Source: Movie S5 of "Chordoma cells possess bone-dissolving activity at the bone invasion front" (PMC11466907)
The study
Chordoma is a slow-growing malignant tumour of the axial skeleton that destroys bone. The authors examine patient specimens and a human chordoma cell line, JHC7 (from a sacral chordoma), and ask whether the tumour cells share features with osteoclasts, the normal bone-resorbing cells, and whether they respond to RANKL, the cytokine that drives osteoclast formation.

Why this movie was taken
It is one of three example time-lapse movies of JHC7 cells cultured on glass-bottomed dishes with RANKL (100 ng/mL in the methods). Nuclei were stained with Hoechst before imaging; the cyan-green signal is presumably this dye, over a greyscale transmitted-light image of the cells. Single panel. Confocal microscope, 2 frames per hour, recordings of over 100 h; which part of a recording this clip covers is not stated, and no clock is visible in the frames supplied. Scale bar 50 µm. Asterisks, where they appear, mark cells the authors want followed.

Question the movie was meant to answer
How do individual JHC7 cells and their nuclei behave over time with RANKL, and how do neighbouring cells interact, if at all?

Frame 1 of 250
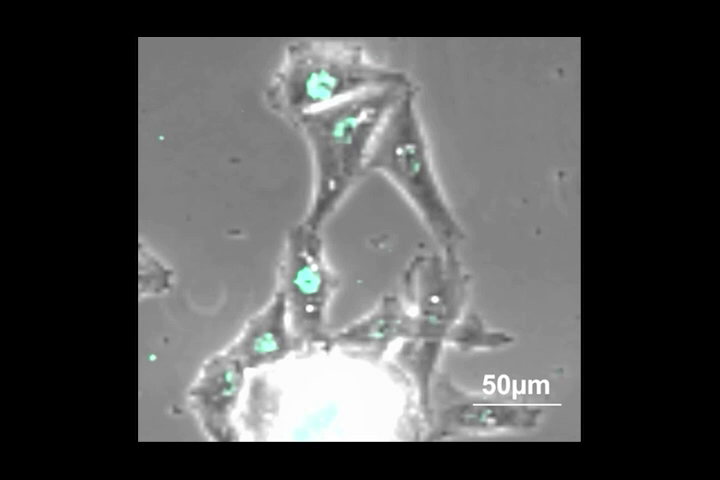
These JHC7 chordoma cells are attached and spread on glass, joined into a loose network, and each outlined cell appears to hold a single nucleus. Chordoma descends from notochord, whereas osteoclasts come from the monocyte lineage. In osteoclast precursors, RANKL binds RANK and acts through TRAF6, NF-κB and NFATc1 to switch on resorption genes and the machinery that fuses mononuclear cells into multinucleated ones. The experiment asks whether the tumour cells do anything comparable. Following nuclei matters because a cell can gain nuclei either by fusing with a neighbour or by dividing its nucleus without completing cytokinesis, and only the history tells these apart.

At this point the cells are flat and elongated, pulled into taut, concave-edged shapes that suggest actomyosin tension between adhesions. Their tapered ends meet those of neighbours around a cell-free gap, but bright boundaries still separate the upper cells, so touching is not yet evidence of shared cytoplasm. Hoechst labelling is patchy and differs between cells, probably through uneven dye uptake or focus, so it cannot be read as DNA content. Small refractile bodies near several nuclei could be vacuoles or lipid droplets. The thick, highly refractile mass below has one smooth outline about 100 µm across, cut off by the field edge, so it could be a single giant cell or a piled-up cluster. Hoechst shows through it only as a dim streak, so its nuclei cannot be counted.

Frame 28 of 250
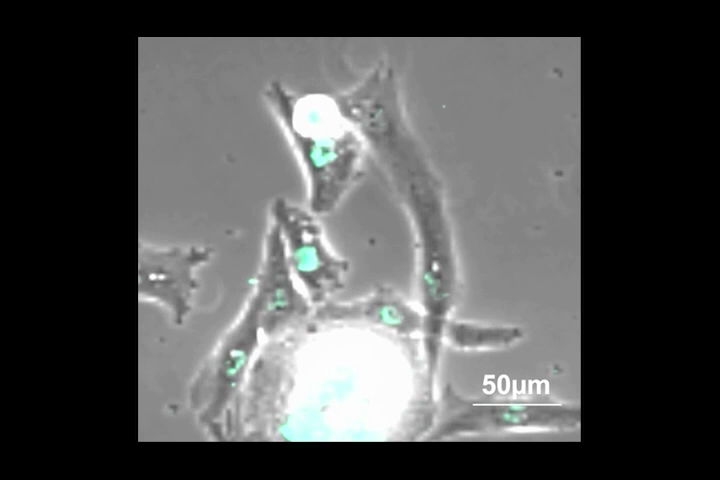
Two neighbouring tumour cells on the right of the network appear to have fused. The upper cell's tail and the lower cell's tip stayed end to end for about 5 hours with a visible step between them (each recorded image is held for two or three frames, so hours here count distinct images at two per hour). At frame 26 the tail still overlapped a ruffled tip; one image later, about half an hour, that boundary had gone, leaving one broad, smooth-edged band with a faint nucleus toward each end. Both nuclei came from separate cells, so failed cytokinesis does not explain this pairing. Fusion probably opened and widened a pore between their membranes, letting actin and cytoplasm reorganise as one, but close overlap could look similar, so shared movement is the next test. The delay suggests that contact alone was not enough. The left-hand pair, also touching tip to tip, kept its boundary and narrowed its contact.

The topmost cell rounded up within half an hour, about 2 hours in, and has stayed round for at least four, with no division seen. That is long for normal mitosis; mitotic arrest or dying are possible.

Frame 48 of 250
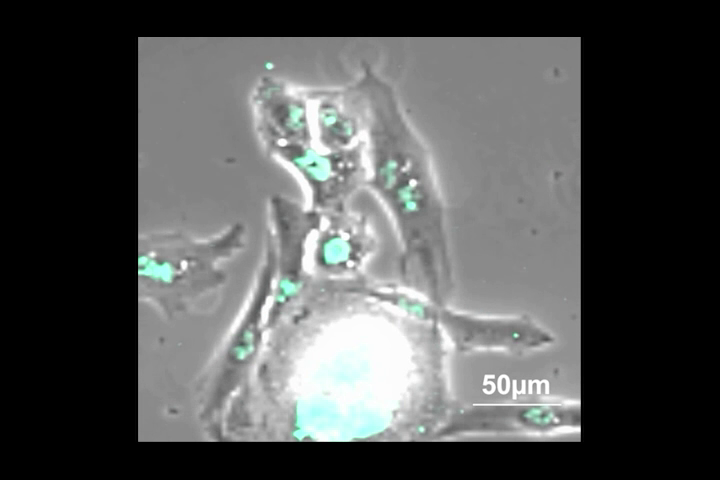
The right-hand pair now behaves as one cell with two nuclei, which strengthens the case for fusion. Their nuclei, nearly 100 µm apart 4.5 hours ago, lie side by side, about 20 µm apart, in the middle of the shared body with no boundary between them. They closed in slowly at first, then covered roughly 35 µm in about an hour, and had arrived by frame 41, while the cell's lower tail retracted from the refractile mass. Dynein pulling along microtubules that now span both former cells could do this, as it does in newly fused myotubes, with contraction of the cell body helping.

The long-rounded cell was in a prolonged mitosis, not dying: it cleaved about an hour into this interval, after some 5 hours rounded, and then flattened into two daughters. A bright border separates them, so cytokinesis appears complete and yielded separate cells.

The left-hand pair broadened their contact and their border has become hard to see, but their nuclei remain nearly 50 µm apart, so fusion there is unproven.

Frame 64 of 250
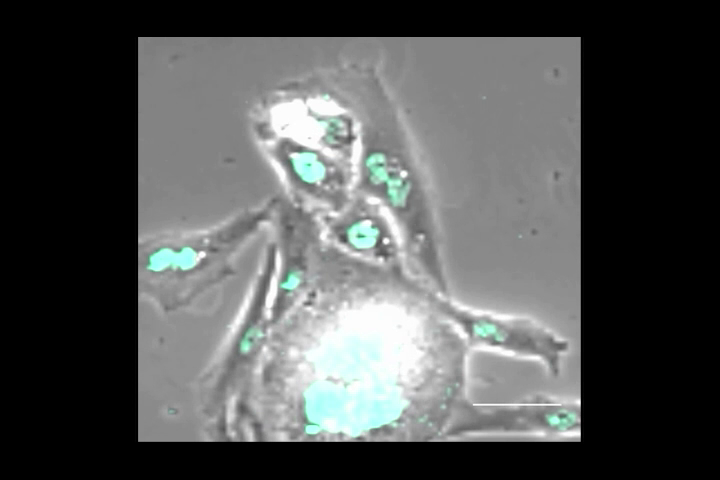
The fused right-hand cell is stable. Its two nuclei have stayed paired for about 3.5 hours and now touch, while its body spread leftward over the first hour or so and closed the gap beside the left-hand pair. Touching nuclei within one moving outline fit a true syncytium better than overlap.

The left-hand pair now looks less like fusion: a border is visible again between them and their nuclei remain about 50 µm apart. Long contact apparently does not commit these cells to merge.

One daughter of the prolonged mitosis rounded by frame 55, blebbed and remains refractile, with its nucleus obscured. Another division so soon is unlikely. It is probably dying or losing adhesion; in other cells, overlong mitosis can leave daughters arrested in the next cell cycle (PMC11821534) or dying.

The refractile mass below is flattening: its glare has shrunk to about half of what it was at frame 28, exposing a broad granular skirt and a large Hoechst mass, as one giant cell spreading on the glass would.

A cell at the left edge, apparently with two abutting nuclei (or one bilobed nucleus), has extended a process to the network. Its history is unseen, so its second nucleus could come from fusion or failed cytokinesis.

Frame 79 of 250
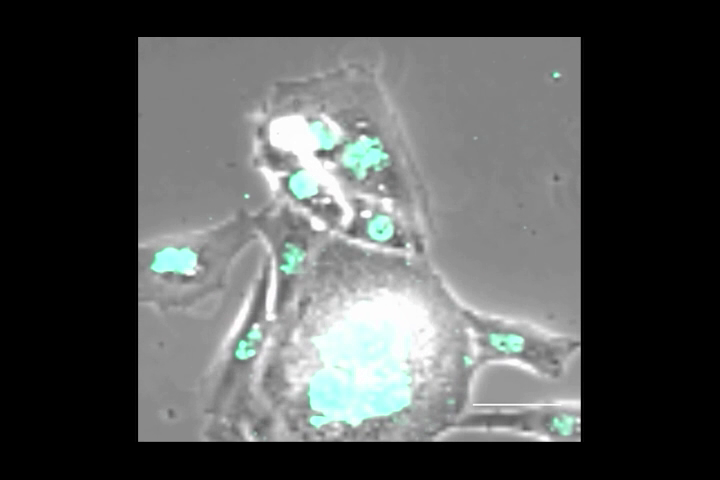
No new fusion is proven in this interval; the existing fused cell is still consolidating. Its two nuclei, already touching, turned and packed together, then in the last hour formed one irregular cluster. Whether they now overlap or only abut cannot be resolved. They also drifted some 15 to 20 µm toward the surviving daughter, while the cell's lower tail drew back. This fits microtubule motors gathering nuclei around shared centrosomes, though that is inference.

The left-hand pair moved further from fusion: by frame 77 a thick bright ridge divides them, with nuclei still nearly 50 µm apart. The lower partner instead slid rightward beneath the fused cell, and their once-bright border faded from about frame 69. A faint line persists and the nuclei remain some 40 µm apart, so thinning or overlap explains this as well as fusion.

The rounded daughter has not respread and its refractile remains have become more compact, favouring death. The left-edge cell's two nuclear lobes now look merged, leaving its origin unresolved.

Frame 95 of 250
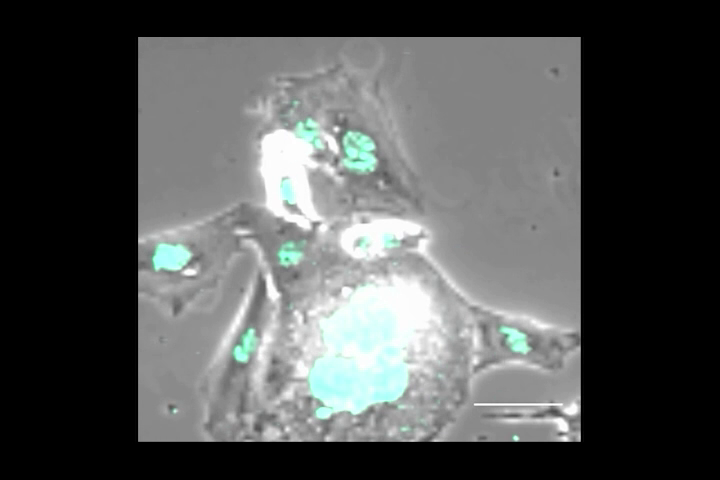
The lower partner of the left-hand pair has divided, which shows that it had not fused with the binucleate cell above it. It rounded up alone between frames 84 and 86, with one nucleus, became two-lobed by frame 92, and is now flattening with two nuclei about 15 µm apart. Rounding to cleavage took about 1.5 hours, far quicker than the earlier 5-hour mitosis. Nuclei sharing cytoplasm usually enter mitosis together, but the fused cell stayed spread; its clustered nuclei now resolve as two abutting lobes. The faded border was therefore close overlap. Whether this division ends in separate daughters or one binucleate cell is not yet visible.

The upper partner contracted into a thick, refractile body in the last half-hour, its nucleus narrowed. Retraction, early mitotic rounding or detachment could explain this.

The lower mass has spread into one broad body with few internal borders around a large Hoechst cluster, so a single giant cell is now more plausible than a piled-up cluster.

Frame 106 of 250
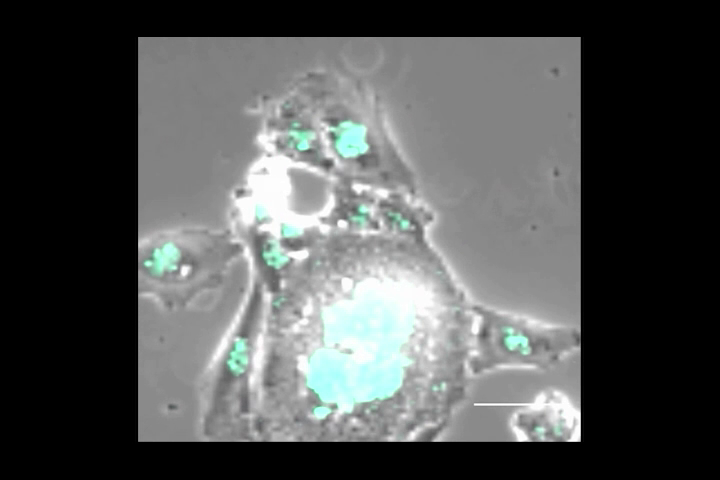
The upper partner of the left-hand pair probably contracted because it was entering mitosis. Within half an hour it drew away from the dead daughter's remains, which I had included in its thick body at frame 95, and became a compact refractile cell with one condensed nucleus. It elongated by frame 101. By frames 104 to 106 two Hoechst patches lay about 20 µm apart, separate from the neighbouring nucleus below, which suggests chromosome segregation about two hours after rounding. Crowding here leaves cytokinesis unproven. As it rounded, neighbouring edges were left stretched around a patch of bare glass.

The lower partner respread within one to two hours as integrin adhesions probably re-formed. Its nuclei are now about 22 µm apart, but I see no convincing border, so two daughters or one binucleate cell both remain possible.

The fused cell stayed spread and kept its nuclei clustered, while a border re-emerged between it and the surviving daughter, favouring separate cells. A rounded newcomer at the lower right is now blebbing with patchy Hoechst signal; late division or death could explain it.

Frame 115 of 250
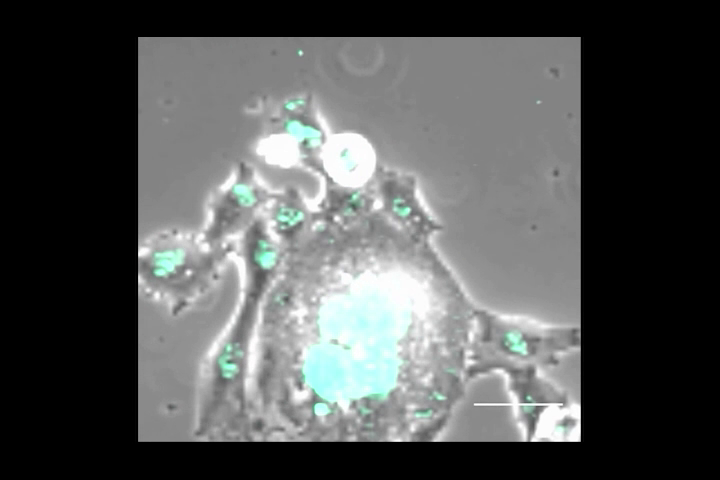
The fused cell has probably entered mitosis. Between frames 107 and 108, within about half an hour, it pulled in its spread body and became a sphere about 30 µm across. The clustered nuclei gave way to one compact Hoechst mass, bar-like from frame 111. That suggests both chromosome sets share one metaphase plate, as expected if a common cytoplasm brings both nuclei under the same cyclin B–Cdk1 activity. Glare at the rounded edge could hide other chromosomes. No segregation is visible after about 1.5 hours, which is not yet longer than the neighbours' mitoses; extra centrosomes could delay it.

The earlier divisions now look complete. Both daughter nuclei of the left-hand upper partner lie in flattened bodies nearly 30 µm apart, with a border between them by frame 111. The lower partner's nuclei are now separated by a notch, favouring two cells over a binucleate one.

The lower-right newcomer partly respread and touched its neighbour, so late division now seems likelier than death, though a refractile portion remains. The giant lower mass did not visibly change.

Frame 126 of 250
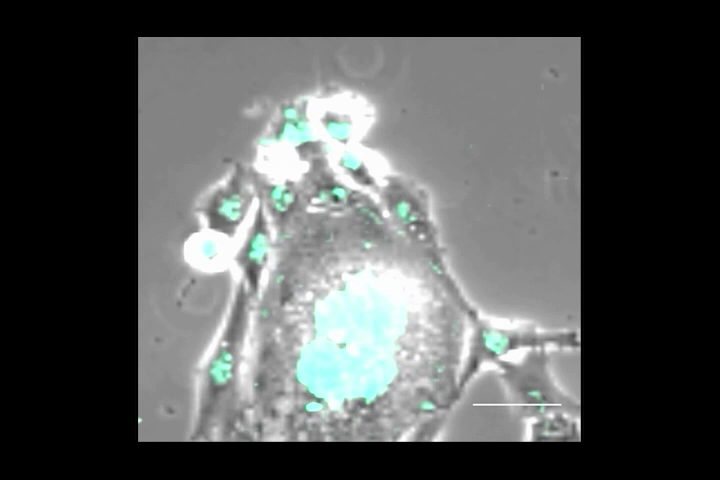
The fused cell has divided in two, so its binucleate state was temporary. It stayed round with a bar-like Hoechst plate until frame 119, about 2.5 to 3 hours after rounding. By frame 121 it was blebbing and elongating, and by frame 124 two lobes each held one compact Hoechst mass. These now lie about 20 µm apart in separately outlined bodies that are starting to spread. Only two masses are visible, so the spindle was probably bipolar, with any extra centrosomes clustered at two poles. Each daughter may therefore carry a mixed, roughly doubled genome in a single nucleus, though ploidy is not measured and abscission is unproven.

The left-edge cell has probably entered mitosis too. It rounded between frames 117 and 119, its lobed nucleus condensed to one mass, and it was drawn toward its neighbours. No segregation is visible yet.

Neighbours spread over the bare glass by about frame 119. The lower-right newcomer lost most of its refractility and flattened, which argues further against death. The giant mass kept its nuclei clustered, with no sign of mitosis.

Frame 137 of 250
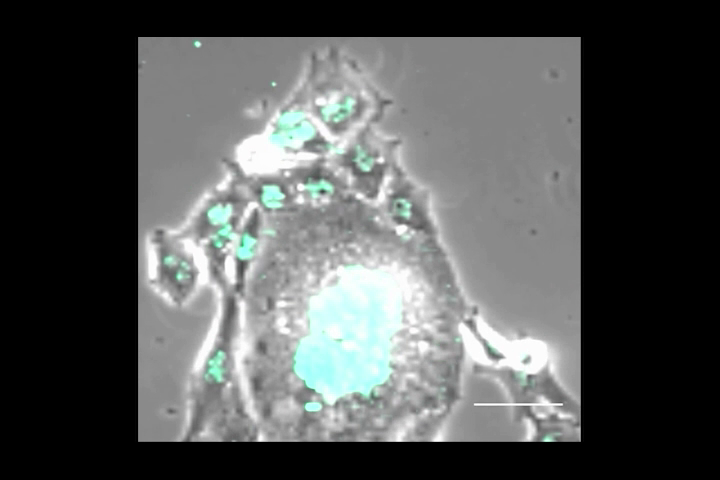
The left-edge cell has divided, so its two nuclear lobes, whatever their origin, ended as the fused cell's did, with one nucleus in each of two daughters. It stayed round with one condensed Hoechst mass until frame 128, elongated by frame 130, and by frame 133 had flattened into two bodies joined by narrow strands, about 3 hours after rounding. A bright border now separates the daughters. The inner one has crawled against the neighbour above; their nuclei lie about 13 µm apart with no clear border, so fusion or overlap is possible.

The fused cell's daughters respread within about an hour. Their nuclei look decondensed, about 30 µm apart across a border, which supports completed cytokinesis.

The cell on the giant's right flank let go and rounded between frames 128 and 130, leaving a thin strand, probably a retraction fibre. By frame 137 it forms two refractile lobes with faint Hoechst in each, suggesting division, though respreading is possible. The giant itself remains spread and its nuclei clustered, so mitosis next door is not drawing it in.

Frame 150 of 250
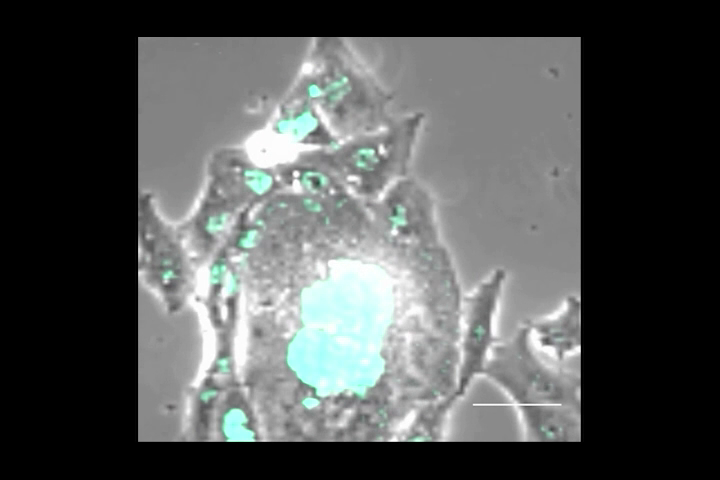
Cells around the giant keep dividing rather than joining it. The slender cell squeezed against its left flank rounded between frames 139 and 141 with one Hoechst mass. By frame 148, about 1.5 hours later, it had flattened again, leaving two nuclei, now about 27 µm apart. The elongated cell below followed: it rounded by frame 146 and shows two masses by frame 148, now about 19 µm apart. Cytokinesis is unproven in both, because they are narrow and crowded. The right-flank cell did divide: its lobes flattened within about half an hour and crawled apart, with bare glass between them by frame 143.

The inner left-edge daughter has moved away from the neighbour above, their nuclei now about 28 µm apart, so their earlier closeness was probably overlap, not fusion.

The giant stays spread with its Hoechst cluster nearly unchanged in shape, so its cytoplasm is evidently isolated from these mitotic neighbours. Since frame 79 that cluster has shifted about 25 µm up toward the network, which suggests slow repositioning inside the spread cell. Whether it is many packed nuclei or a few huge polyploid ones cannot be resolved, leaving fusion and failed division both open as its origin.

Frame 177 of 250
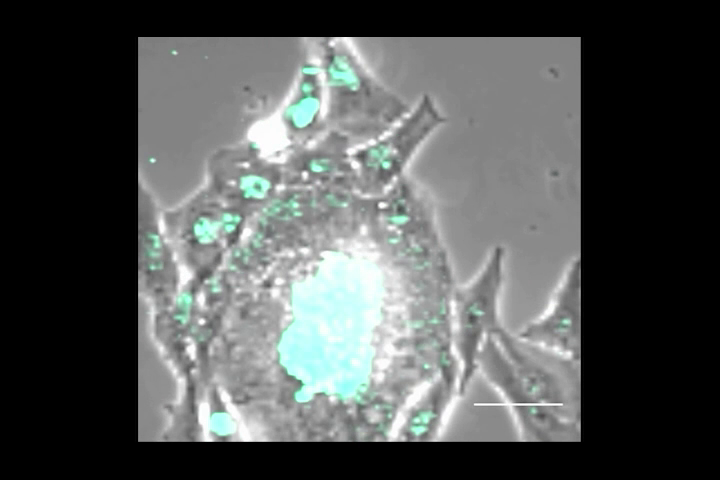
The giant cell and its left-hand neighbours have flattened against each other, with no clear fusion over these 6 hours. The bright borders along the giant's left flank faded within about an hour, leaving a granular seam, while the neighbours' outer edge filled a concave gap over bare glass. Post-mitotic respreading and overlap probably explain this: faded borders misled earlier, and no nucleus is seen joining the giant's cluster. Some flank nuclei became faint, however, so their fate cannot be followed.

The giant's Hoechst cluster, about 78 by 55 µm, drifted only about 7 µm, though the notch between its lobes became shallower. That suggests slow repacking without mitosis. Faint Hoechst specks are spreading along its upper and right rim; flattened neighbouring nuclei, fragments or cytoplasmic dye could produce them.

Above the left flank, two nuclei moved to about 14 µm apart. A bright line between them at frame 159 is no longer clear, making them a fusion candidate, but not a proven one. Elsewhere a narrow cell pushed up beside the giant's lower right with sharp borders, so it remains separate. No new mitotic rounding is evident.

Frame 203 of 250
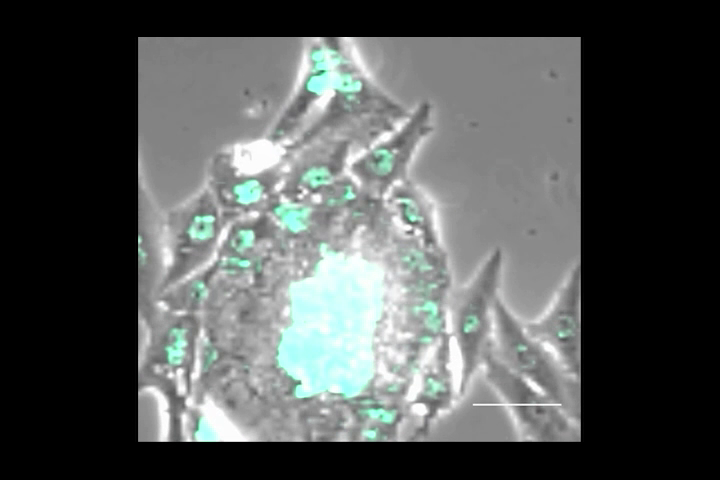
The giant's upper-left rim now has the best candidates for cells joining it, though fusion is not shown. One nucleus sits just inside the rim, where Hoechst had been scattered specks; it formed a broad patch by frame 186 and a compact one from 190. It may have flattened out or come into focus rather than newly arrived. A second lies nearby with no clear border toward the giant, but thin cells overlapping its edge would look the same. Neither has joined the central cluster, which barely changed, although the fused cell gathered its nuclei within hours.

The second nucleus belonged to my earlier fusion candidate. That pairing now looks wrong: a ridge appeared between the two by frame 190 and persisted, with their nuclei now about 24 µm apart.

At the top, two neighbours' nuclei closed from about 31 to 14 µm. The ridge between their bodies remains below the nuclei, so close packing still explains this as well as fusion. The narrow lower-right cell pushed its nucleus about 23 µm further up the giant's flank, still sharply bordered.

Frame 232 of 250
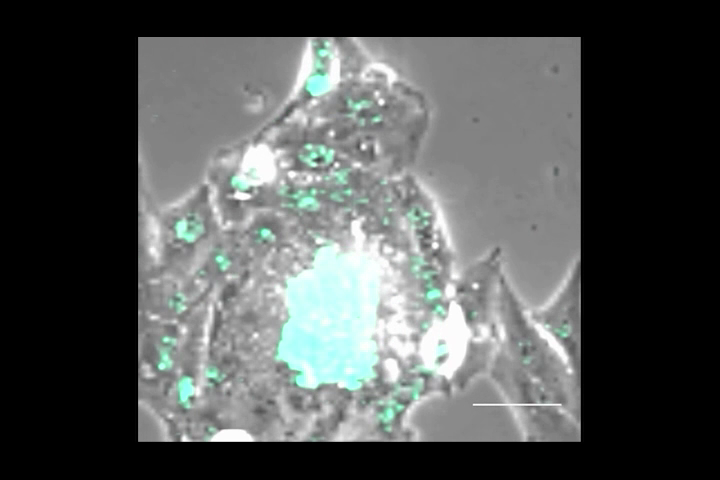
The fused cell's two daughters have probably merged again, above the giant rather than with it. The pointed cell at the giant's upper right and the neighbour above are those daughters. Some 19 to 20 hours after they split, the bright border between them went within about an hour (frames 208 to 212), and the notch filled into one smooth, spreading edge. Their nuclei, about 45 µm apart at first, closed to about 15 µm by frame 221 and now form one irregular patch. Border loss followed by nuclei gathering repeats the first fusion, probably by microtubule motors working in shared cytoplasm. As sisters they could instead have reopened an unsevered bridge; in RANKL-treated mouse osteoclast cultures, incomplete cytokinesis as well as fusion produces polyploid cells (PMC4751386). Overlap is not excluded until they move or divide together.

The upper nucleus of this pair left its former companion at the top, so that earlier closeness was only packing.

A cell against the giant's lower-right flank rounded by frame 223 around one Hoechst mass, probably entering mitosis, and bare glass opened below it.

The giant's cluster barely changed. The compact rim nucleus broke up into faint specks again, favouring a focus or flattening effect over recruitment; its neighbour drifted about 13 µm inward but remains unproven.

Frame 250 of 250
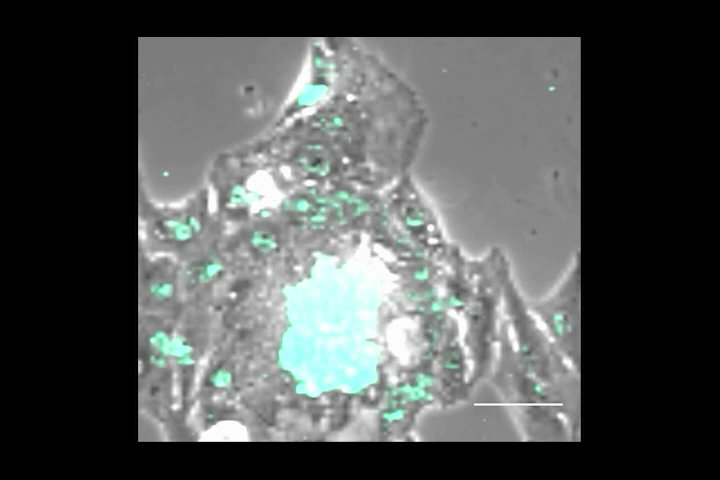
The cell beside the giant's lower-right flank has divided. It was collapsing into a wedge by frame 234, and at frame 239, about 3 to 3.5 hours after rounding, it formed two round bodies split by a bright cleft, each with some Hoechst. These flattened within half an hour, and two Hoechst patches now lie roughly 33 µm apart along the flank with a bright border beside them. Crowding hides whether abscission is complete.

The re-merged pair above the giant is holding together. For about 8 hours its body has kept one smooth outer edge with no line between the two nuclei, which stay gathered as faint patches. The bright ridge at its upper left is the standing border with the narrow, brightly labelled cell there, so that neighbour remains separate. Overlap of two thin cells is still not excluded.

On the left flank, two nuclei about 23 µm apart now abut, making another fusion candidate, or merely packing.

The giant neither divided nor visibly recruited a nucleus to its stable cluster. Refractile granules beside it coalesced into a body about 20 µm across without obvious Hoechst, perhaps a vacuole or lipid. Its origin predates the clip, so RANKL-driven fusion cannot be inferred from it, especially without an untreated comparison.

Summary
JHC7 cells pull, crawl, touch and repeatedly round up to divide, while a giant cell persists among them. The file's 250 frames hold 113 distinct images, so at two images per hour the clip covers about 56 hours (longer if images were left out). Contact rarely led to merging. The clearest probable fusion followed about 5 hours of tip-to-tip contact: the boundary vanished within half an hour, at about 6 h, and two nuclei from separate cells gathered over the next 3 hours, probably pulled by microtubule motors through shared cytoplasm. This binucleate cell rounded at about 24 h, apparently put its chromosomes on one plate, and by 28 h had split into two bodies, each with one Hoechst mass. Those two daughters probably merged again at about 47 h. Other cells divided at about 7 h, between about 20 and 33 h, and at about 53.5 h, while one daughter of a 5-hour mitosis probably died. The mass that was thick and refractile at 0 h flattened into a spread giant with a large Hoechst cluster by about 14 to 17 h. That cluster shifted some 25 µm by 34 h and then settled, without mitosis or proven recruitment of nuclei, as neighbours packed around it.

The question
The movie answers this partly. Individual cells migrate, overlap, divide and occasionally seem to fuse; their nuclei can gather and later be divided between daughters. Frames 1–48 show the best fusion, frames 64–79 its stability, and frames 107–126 its division. Frames 208–250 show the daughters' border vanish and their nuclei gather. Border loss followed by nuclear gathering also marks the fusions the authors label in companion movies S3 and S4. Contact often ended without fusion: the left-hand pair stayed separate, and its lower cell divided alone (frames 84–95). The giant (frames 64–250) did not visibly form by fusion, because its nuclei could not be counted at the start. Without an untreated control or a membrane or cytoplasmic marker, the movie cannot show that RANKL caused any of this, or that cells resorb bone.

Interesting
1. A fused cell can apparently return to mononucleate daughters by mitosis, and those sisters can apparently merge again some 19 to 20 hours later. Mature osteoclasts are generally post-mitotic, although RANKL-treated mouse osteoclast cultures also become polyploid by incomplete cytokinesis (PMC4751386). Such cycles could generate polyploid, genetically mixed tumour cells. I am fairly confident of the division, less so of either merger; the second could be a sister bridge reopening. Mixing cells with differently labelled histone H2B and cytoplasm, marking midbodies, then measuring ploidy by FISH, would test it.

2. The giant retained strong Hoechst signal and skipped mitosis while its neighbours divided. It may be arrested, cycling slowly or endoreplicating; neighbours may also dim by sharing the dye between daughters. Its lack of visible mitosis is clear, the cause is not. FUCCI reporters, EdU and three-dimensional nuclear imaging would separate these, and also distinguish many nuclei from a few polyploid ones.

3. Rounding to cleavage ranged from about 1.5 to 5 hours, and one daughter of the longest probably died. Spindle-checkpoint delay is possible, but so is damage from Hoechst and illumination. I am confident of the delay, not its cause. Label-free controls, lower light dose and spindle and caspase reporters would test this.

